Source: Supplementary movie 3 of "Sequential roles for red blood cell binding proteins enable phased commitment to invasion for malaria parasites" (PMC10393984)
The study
The authors film live merozoites, the motile invasive stage of the malaria parasite Plasmodium knowlesi, meeting red blood cells (RBCs) in culture. They use genome editing and antibodies to ask what two parasite ligands, NBPXa and DBPα, do during invasion.

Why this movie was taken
It is part of the basic description of merozoite-RBC contact, before any gene is deleted. RBCs, apparently human (not stated for this movie), were pre-loaded with Fluo-4-AM, a dye that fluoresces more brightly when it meets calcium, then mixed with purified late-stage parasites (schizonts), which release merozoites. Left panel: transmitted light. Right panel: Fluo-4 fluorescence of the same field (green on black). The methods give 1 frame per second; the printed counter runs from 000 to 175, which fits seconds. The scale bar is 5 µm in the figure made from this movie; the bar in the movie is not labelled.

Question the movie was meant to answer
Does a Fluo-4 signal appear when a merozoite contacts a loaded RBC, and if so where, and when relative to what the merozoite and RBC are doing?

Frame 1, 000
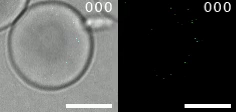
A *P. knowlesi* merozoite meets its prospective host, an RBC that has no nucleus and cannot engulf it, so the parasite must drive its own entry. In earlier work, merozoites glide on an actin-myosin motor and deform the RBC, then bring the apical end against its membrane. Their apical organelles, micronemes and rhoptries, release ligands and the proteins that build a tight moving junction, through which the merozoite pulls itself into a vacuole. NBPXa and DBPα are ligands for the steps before that junction. RBCs normally pump free calcium down to very low levels, so Fluo-4 loaded into the RBC should report calcium reaching the dye where the merozoite breaches or perturbs the membrane, and show whether that comes before or after deformation and entry.

At clock 000 the pair is already in contact, or nearly so: the elongated merozoite lies outside the RBC with one end at its rim, though which end is apical cannot be told. The RBC is still round and smooth, with at most a slight flattening at the contact, so there is no sign of strong deformation or entry. Fluo-4 gives only scattered specks with no focus at the contact. They lie over the RBC and not in the medium, and spare its thin centre, so they are probably resting dye just above the display floor. That fits low resting calcium and provides the baseline.

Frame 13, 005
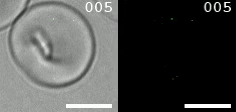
The merozoite is now travelling over the RBC surface and bending its membrane, without yet entering. It first presses into the rim, denting the outline and raising a fold ahead of itself within about a second. It then slides several micrometres across the cell face as the dent relaxes, and by 005 it has swung its long axis sharply, with a new crease running from one end. If the bar is 5 µm, it covers roughly 1 µm per second, near the gliding speed reported for *P. knowlesi* merozoites. This directed travel suggests its actin-myosin motor is pulling on adhesins bound to the RBC, with the same traction probably wrapping the pliable membrane. NBPXa could contribute here, but this movie cannot show that.

Although the merozoite overlies the RBC, its free movement and turning argue against a fixed junction. Fluo-4 still shows only changing specks, none following the parasite, so neither gliding nor this early deformation produces a detectable calcium signal.

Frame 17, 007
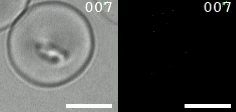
The merozoite is still gliding and turning on the RBC, and now the membrane beneath it buckles more strongly. In the first second it advances about 1-1.5 µm (if the bar is 5 µm) along its long axis, leaving a dark, dimpled patch of membrane behind. In the next second it gains little ground but swings round again, and paired dark folds flank it, one curling around its leading end. The RBC rim stays round, so the distortion is local. This probably reflects motor traction dragging the membrane and underlying spectrin skeleton through bound adhesins, faster than the skeleton can recoil. The brief shortening of the merozoite at 006 may be tilting, or partial wrapping by membrane, rather than entry; the change of pose a second later argues against a fixed junction.

Fluo-4 shows no focus at the parasite or its folds. The brighter speck near the counter lies well away from this contact. Stronger local bending alone therefore still gives no detectable calcium signal.

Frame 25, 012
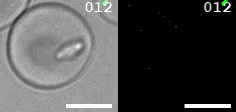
The merozoite makes one more dash across the RBC and then parks close to the rim, and the host membrane recovers behind it. It swings round and travels about 2 µm between 007 and 009 (if the bar is 5 µm), trailing a sharp crease. From 009 to 012 it barely advances, the crease fades and the RBC surface smooths to a shallow central dimple. Folds that vanish within seconds of the stop support the idea that motor traction was deforming an elastic spectrin skeleton, rather than damaging it.

The pause could be the start of firmer attachment, perhaps with the apical end engaging, or just a break in gliding. The merozoite keeps its full elongated outline with no constriction, so nothing shows entry yet. The adjacent rim looks fainter, perhaps because the RBC has locally tilted or been pulled.

Fluo-4 is still dark at the merozoite. The brightening patch by the counter is beyond this RBC, and its source cannot be identified. Gliding, deformation and recovery thus precede any detectable calcium signal here.

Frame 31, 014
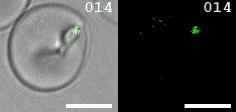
The merozoite now appears to engage the RBC firmly, and the first Fluo-4 focus at this contact appears at its rim-facing end. During 013 the parasite swings its long axis steeper while that end stays near the rim, where the RBC outline puckers inward. By 014 the membrane has buckled sharply: folds run from the opposite end into the central dimple, and the merozoite looks shorter, probably because it is tilted or partly wrapped. The pause at 012 therefore looks more like the start of attachment than a break in gliding.

The rim pucker precedes the calcium signal, but the strongest buckling and the focus share a frame, so their order is unresolved. In *P. falciparum* the same kind of punctate signal also coincides with a final, often intense, deformation (PMC8206130). If this end is apical, secreted rhoptry or microneme contents may have breached the membrane locally, letting calcium meet the dye, or dye enter a calcium-rich apical space. Elsewhere the RBC shows only faint specks, denser than in the seconds before but about as many as in the first second of contact. That argues against gross leakage, though not against a slight general rise. One frame cannot show persistence, and no constriction or clear entry is visible.

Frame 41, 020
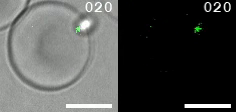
The merozoite has fixed one end to the RBC and pivots about it into a position for entry. The Fluo-4 focus persists from 014 to 020, ending only about 0.3 µm from where it began (if the bar is 5 µm), while the body turns around it. The marked end is therefore very probably apical, and the contact a firm attachment rather than gliding adhesion.

The RBC recovers first: by about 016 the folds let go of the opposite end and the merozoite regains its elongated outline, supporting partial wrapping at 014. In *P. falciparum* too, the signal accompanies a membrane recoil in which only the apical end stays firmly attached (PMC8206130). At 018 the parasite looks short and refractile, probably because its rear has lifted and it is seen nearly end-on; by 020 the rear projects beyond the rim, with the apex still on the RBC.

Calcium signal thus precedes reorientation and outlasts strong deformation, so bending alone does not sustain it. Discharged rhoptry contents may keep the apical contact open to dye or calcium, and DBPα may help commit this step, but neither is shown. Elsewhere the RBC keeps only sparse faint specks, thinning again by 020, and no entry is visible.

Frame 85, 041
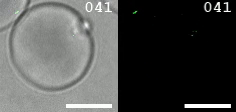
The merozoite is now entering the RBC, apex first. At 023 it stands almost end-on to the rim with most of its body outside. Its external part then shortens steadily, and by 041 only a small refractile rear remains in a notch. A pale, uneven zone grows just inside, probably the incoming parasite and its forming vacuole. Tilting alone would not explain that zone, so over roughly 15-18 s the merozoite has probably pulled itself through a moving junction, which in other work is built from AMA1 and RON proteins and driven by its motor. The RBC stays round, so entry needs little of the earlier buckling.

The strong Fluo-4 focus has collapsed by 023, before most of the body enters. Faint specks persist near the leading end, with a weak rise at 033, and lie deeper later. The junction may have sealed the contact, or calcium or dye may have dispersed; bleaching or focus could contribute. The bright spot in the neighbouring RBC is separate from this contact.

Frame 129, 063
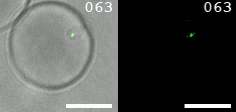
The merozoite finishes entering, and the RBC closes behind it. Its refractile rear shrinks into the notch at 044 and is gone from outside by 047-048, so entry took roughly 20-25 s from the end-on pose at 023. The rim keeps a kink, then a small pit at 056-059, and is nearly smooth by 063, consistent with the vacuole pinching off and the RBC membrane resealing, though scission itself is not resolved.

Fluo-4 brightens again as the rear disappears: specks at 044-046 become a compact focus within about a second at 047, strong through 059 and weaker at 063. It stays about 2 µm inside the rim (if the bar is 5 µm), near the parasite's leading end, so it does not mark the closing pore. Calcium may be meeting dye trapped in the vacuole or apical secretions, or dye taken up by the parasite.

This recovery argues against bleaching as the main cause of the earlier collapse. The pale zone also fades by 063, so focus may contribute to the final dimming. The faint specks over the rest of the RBC have now all but vanished. There is no detectable general calcium influx, but cytosolic dye may be bleaching, and with its resting level below the display floor a small rise would go unseen.

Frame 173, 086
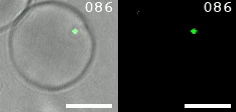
The parasite is now settled inside a resealed RBC, and its Fluo-4 focus holds for at least 20 s more. The focus is bright again by 066, dips at 075, recovers by 077 and is still strong at 086. The weakening at 063 was therefore a brief fluctuation, perhaps from the parasite tilting or shifting in focus, and not the signal ending. The focus drifts only about 0.5 µm toward the entry side (if the bar is 5 µm), beside a faint pale zone, so the parasite is probably turning or settling slightly within its vacuole.

A compact signal outlasting closure fits dye and calcium held in the vacuole, in apical secretions or in the parasite itself; an open pore is not needed to sustain it. The RBC cytosol stays dark and the rim smooth. In other work, invaded RBCs often become spiky (echinocytosis) after entry, but that has not begun here. The blurred body moving around the opposite rim cannot be identified and triggers no signal.

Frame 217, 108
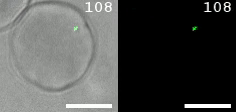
The internalised parasite stays inside an RBC that remains sealed, and its Fluo-4 focus, steady until 103, now starts to blink about a minute after the rear disappeared. It falls to a single faint trace at 105, is back at 106, is undetectable at 107 and returns, small and patchy, at 108. Losses and recoveries within a second are too fast to read as calcium steadily clearing or dye dispersing; parasite movement through focus, or rapid calcium changes, could cause them.

The focus also wanders parallel to the nearby rim: about 0.3 µm one way by 097, 0.8 µm back by 103, then part-way back again (if the bar is 5 µm). Similar jumps occur from one second to the next, so the path fits a parasite jostling or turning in its vacuole better than directed gliding, though RBC tilt could add to it.

No signal spreads into the cytosol. The far rim softens and looks slightly uneven at 108, which could be tilt or a first shape change, but there are no echinocytic spikes. A dark round body, perhaps a pigment-filled residual body from a burst schizont, abuts the rim at 089 and leaves without evoking a signal, so such passive contact is not enough.

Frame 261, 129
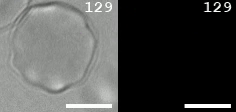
The invaded RBC is now starting echinocytosis, the crenation that other work describes after merozoite entry. Shallow bulges and bright facets develop near the far rim by 114-119, corners sharpen by 125, and by 129 the outline is scalloped on several sides, though not yet spiky. The unevenness at 108 was therefore probably the first sign, with clear change about 65-80 s after the rear disappeared. Bending spread around the cell suggests a whole-membrane imbalance rather than a push from the parasite. Expansion of the outer leaflet is a likely source: in *P. falciparum*, echinocytosis is linked to rhoptry discharge into the membrane and survives block of the RBC's Gardos potassium channel, which makes potassium and water loss by that route less likely (PMC8206130). The blurred body outside touches at most one side, so it cannot easily explain the pattern.

The Fluo-4 focus flickers: almost absent at 111 and 122, bright at 125, undetectable at 129. Parasite movement through focus or fluctuating calcium could do this, so 129 need not be its end. The cytosol stays dark, so crenation begins without a detectable general calcium rise, although the black-clipped display could hide a small one.

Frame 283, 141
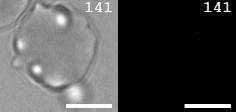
Echinocytosis now moves from shallow scalloping to discrete spicules, about 90 s after the merozoite's rear disappeared. The RBC changes little until 133-134. Then, within about a second, one bulge on the far side becomes a small refractile knob at 135. A second condenses over 135-138, and by 141 a third has brightened and a tiny bud projects from the rim in profile. The other knobs probably are spicules on the cell faces seen end-on, acting as small lenses. Two form far from the parasite's focus and one about 2 µm from it (if the bar is 5 µm), while the rim nearest the parasite stays smoother. Such separated sites fit a membrane-wide imbalance, in which excess outer-leaflet area buckles into points held by the spectrin skeleton. The blurred body touches the rim only elsewhere, so it is an unlikely cause.

The parasite-associated Fluo-4 focus keeps blinking: it is back at 131, gone at 133-134, weak at 135, near nothing at 137, bright at 138 and 140, and a trace at 141. So 129 was not its end. Neither the spicules nor the cytosol light up, so crenation still needs no detectable general calcium rise.

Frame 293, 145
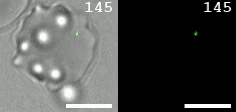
Echinocytosis accelerates, and spicules form by sudden buckling rather than slow growth. The RBC barely changes from 141 to 143; then, within about a second, the broad bright bulge at the rim collapses into a compact knob at 144. A faint swelling on the cell face also becomes a knob by 145, making five in all, while a small rounded bud appears at the rim and neighbouring stretches of rim become scalloped. This stepwise pattern suggests membrane stress builds until a shallow bend becomes unstable, with the spectrin skeleton probably limiting each spicule's size.

The external body drifts off the rim by 143 and is still clear of it when the first new knob forms, so it did not push that one out. Its return beside the new bud at 145 leaves that site less certain.

The Fluo-4 focus is lost at 142, barely detectable at 143 and bright by 145, about 0.2 µm from its 141 position (if the bar is 5 µm). The source has therefore stayed put, and neither spicules nor cytosol light up.

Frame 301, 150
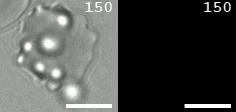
Echinocytosis now spreads around the RBC, including the rim near the parasite, which had stayed smoother. That rim becomes wavy between 148 and 150, supporting a membrane-wide stress rather than one confined to the far side.

The five existing knobs persist, and the pale rim projection beside them tightens into a small refractile sixth by 149-150. This one sharpened over several seconds, so not every spicule forms by abrupt buckling. The bud near the external body keeps its shape when that body moves clear at 146, then rounds up further by 150, so continued pushing is not needed to maintain it.

The far rim draws inward, and the largest knob shifts about 1 µm toward the cell centre (if the bar is 5 µm), much more than its neighbours. The RBC may be contracting toward a more spherical form or rolling slightly.

The parasite's Fluo-4 focus falls to a bare trace at 146 and is undetectable at 148-150. Earlier losses reversed, so this may be another flicker. The RBC cytosol remains dark as crenation advances.

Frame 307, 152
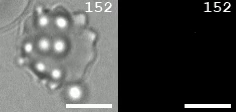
Echinocytosis moves to a finer pattern, with large bulges giving way to smaller, more numerous spicules. By 151 the largest, central knob has resolved into two about 1.6 µm apart (if the bar is 5 µm), while its neighbours barely move. It probably split, although two overlapping spicules coming apart is possible; either way, its earlier inward shift now looks more like local reshaping than rolling. At 151-152 the broad pale bulge beside the uppermost knob tightens into another compact spicule. Excess outer-leaflet area would favour such tight curvature, with the spectrin skeleton setting a small spicule size.

The rim nearest the parasite now joins in: a blunt bud and a sharper corner stand out by 152. The bud beside the external body also sharpens as that body moves off, so it is not being pushed out. The small rim spicule dims, probably by tilting.

Fluo-4 gives only a trace at 151 and 152, near the parasite's earlier site but too weak to call a recovery. Spicules and cytosol stay dark.

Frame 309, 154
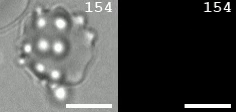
Echinocytosis advances beside the parasite: the blunt bud and sharper corner on the nearest rim pull in from broad bulges toward compact, refractile spicules, the first further along than the second. The six largest knobs hold their places within about 0.2 µm (if the bar is 5 µm), so established spicules are stable while new ones form. The wavy rim just beyond the corner flattens into a smooth arc at the same time, perhaps because its excess membrane is gathering into the spicules, although slight tilting could also smooth it.

The external body slides about 1.6 µm along the RBC to the existing small bud. The rim it leaves is smooth, with no spicule, again arguing that its contact does not cause crenation. The small rim spicule that dimmed earlier is bright again, so it was not lost.

The Fluo-4 trace of 152 is gone, with no signal from the new spicules or cytosol; given earlier flickers, two seconds cannot show that it has ended.

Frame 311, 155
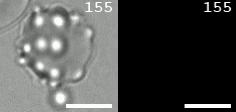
Echinocytosis reaches the smooth stretch of RBC rim on the parasite's side. Within a second, a small refractile spot appears at the far end of the arc that had just flattened, where there had been only a faint paleness at 154. It is probably a young spicule, still elongated and dimmer than the established knobs. The external body is 2-3 µm from this site (if the bar is 5 µm) and moving about 0.5 µm further off, so it is not pushing the spot out. The flank pressed against the neighbouring RBC is still smooth along its upper part, so crenation does not yet ring the whole cell.

Near the parasite, the corner becomes a rounder, more compact bud, while the blunt bud shrinks and dims, through tightening or a change in focus. The upper and central knobs shift together by about 0.3 µm toward the upper side, but those on one flank hardly move, so the RBC is probably rolling slightly or drawing inward.

Fluo-4 remains dark in the cytosol, at the new spicule and at the parasite.

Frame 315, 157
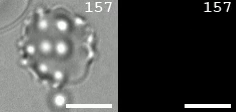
Echinocytosis now breaks up smooth rim on both sides of the RBC at once. Near the parasite, the rim beyond the former corner throws out a new bulge at 156, and by 157 that bulge and the corner are two compact, refractile buds about 1.5 µm apart (if the bar is 5 µm), with a curved fold running inward between them. On the opposite flank, where the RBC abuts its neighbour, a rim that was smooth at 155 becomes a row of tiny beads by 157. Simultaneous buckling on opposite sides supports a membrane-wide stress: excess membrane probably pinches into outward points and leaves concave puckers, as expected for a bilayer held by the spectrin skeleton.

The faint spot at the far end of the arc fades by 157 and leaves smooth rim, so the "young spicule" at 155 was a transient bulge, perhaps lost as membrane was drawn toward the new buds or as the cell tilted. The blunt bud that dimmed at 155 is bright and sharp again.

The large knobs persist, shifting together by about 0.5 µm, which fits cell drift or slight rolling. The external body touches the RBC at 156 but lies over 5 µm from the new buds. Fluo-4 remains dark throughout.

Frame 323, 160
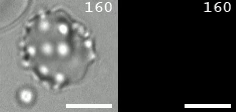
Echinocytosis near the parasite continues toward a finer texture, as one blunt bud gives way to several small beads. The bud shrinks to a compact spot by 159. By 160 about three tiny refractile points line that stretch of rim, and a dark fold cuts inward beside the adjacent large knob, mostly within the last second. The bud has probably subdivided, as the central knob seemed to at 151, with excess outer-leaflet area taken up by tighter curvature at a scale the spectrin skeleton allows.

The fold between the two buds made at 157 flattens out while the buds remain, so that pucker was temporary. The large knobs persist and shift together by about 0.2 µm (if the bar is 5 µm), mostly cell drift.

The external body presses against the small rim buds at 159, then leaves by 160. Those buds look unchanged, so the touch neither made nor erased spicules. Fluo-4 stays dark at the parasite, now undetected in the sampled frames since 152, and in the cytosol.

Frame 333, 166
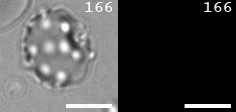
Echinocytosis adds another large spicule to the RBC face, again by abrupt buckling. A broad, pale bulge, already faint at 160, strengthens around 163 and condenses by 164 into a compact refractile knob beside the central ones, having shifted about 0.6 µm (if the bar is 5 µm). Meanwhile the dark fold by the upper knob lengthens to border this bulge, then shortens as it tightens, so fold and spicule are probably linked parts of one buckling event.

Near the parasite, the brightest of the rim buds shrinks at 161, and the tiny beads become a convoluted ridge by 163. These small features seem still labile, while the older large knobs hold. The external body fades out of focus well away from these sites, so it did not push the new spicule out.

The Fluo-4 focus returns at 163 beside the upper knob, close to the ridge, and is a trace at most by 164. The loss after 152 was therefore not its end. Measured against the older spicules, the focus has moved roughly 1.5 µm since 145, while those spicules kept their own spacing. The crenating membrane and the parasite have thus shifted past each other, through slight rolling, reshaping of this side, or the parasite being pushed aside. The cytosol and the new spicule stay dark.

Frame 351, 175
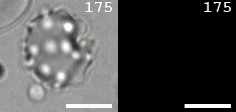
Echinocytosis now deforms the parasite-bearing side of the RBC, its last relatively smooth region. Between 166 and 172 a dark fold spreads along the remaining smooth arc, leaving a thin, pale flange outside it. By 173-175 this rim is angular and creased, and the neighbouring beaded ridge is ragged and notched. The large knobs persist, so the cell is probably drawing in and buckling where excess membrane remains.

Beside the upper knob, a rounded contour about 1.2 µm across (if the bar is 5 µm) becomes clearer at the rim. It could be the parasite pushed outward by the contracting cell, or a membrane bleb. The Fluo-4 focus lies on its inner edge and blinks from second to second: bright at 167, almost gone at 168, weaker at 169-170, absent at 171, bright at 172, gone and then bright again within 173, and a bare trace by 175. It shifts about 0.4 µm alongside the knob, fitting slight rolling. A confined signal thus still recurs about two minutes after entry, with no detectable cytosolic rise.

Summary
A *P. knowlesi* merozoite invades an RBC in stages: motile contact, apical attachment, entry and sealing, followed by host-cell crenation. From 000 to 012 it glides over the RBC, probably by its actin-myosin motor, raising folds that relax within seconds. At 014 one end, very probably apical, engages the membrane near the rim; strong buckling and a Fluo-4 focus appear together there. The RBC relaxes by about 016, while the merozoite pivots around its fixed end through 020. It stands end-on at 023, and its external part shrinks until the rear disappears by 047-048, presumably through a moving junction, which is not itself visible. The rim is nearly smooth by 063. The focus collapses between 020 and 023, returns abruptly at 047, holds until about 103, then blinks near the parasite until the end. Echinocytosis begins around 108-119, scallops the outline by 129, produces spicules from 135 and rings most of the cell by 157, leaving the RBC shrunken-looking and creased by 175. No general cytosolic calcium rise is evident, but from about 048 the RBC's resting dye is itself below the display floor.

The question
Yes: a Fluo-4 signal appears, but not at first contact. Frames 000-013 show gliding, deformation and attachment without a focus. It first appears at 014, at the merozoite's RBC-attached, probably apical, end, and persists to 020 while the body pivots. It therefore follows early deformation and precedes both the end-on pose (023) and visible entry (by 041). Its order relative to the strongest buckling is unresolved, because both share frame 014. In *P. falciparum* a punctate signal likewise appears near the end of deformation, on average 3.5 s before entry and lasting about 11 s (PMC4344246). The movie answers where and when clearly for this one event, but only partly as a general rule. It cannot show whether calcium entered the RBC, dye entered the parasite's apical space, or which ligand is responsible.

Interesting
1. The Fluo-4 focus outlasts sealing, recurring from 047 to 173 with only a trace at 175. From 105 it vanishes and returns within a second or so. Dye may be trapped in the vacuole, in apical secretions or in the parasite. Persistence is clear; compartment and cause of flicker are uncertain. Three-dimensional imaging with a vacuole marker and a calcium-insensitive dye would separate location, focus and calcium changes.

2. Crenation starts 60-80 s after entry, and several spicules form by sudden buckling (135, 144, 163-164), without a detectable cytosolic calcium rise. Timing is well supported, but the black-clipped display and probable bleaching may hide small rises. In *P. falciparum*, echinocytosis survives calcium chelation in the RBC (PMC4344246) and Gardos channel block (PMC8206130), which favours membrane material from the rhoptries. Whether this holds in *P. knowlesi* needs the same treatments, with ratiometric calcium imaging.

3. Between 145 and 163 the Fluo-4 focus shifts about 1.5 µm relative to the older spicules, and a rounded contour beside it becomes clearer at the rim by 173-175. It could be the parasite pressed outward by the contracting RBC, or a membrane bleb; confidence is low. Fluorescent parasites and labelled RBC membrane, filmed for longer, would distinguish them.

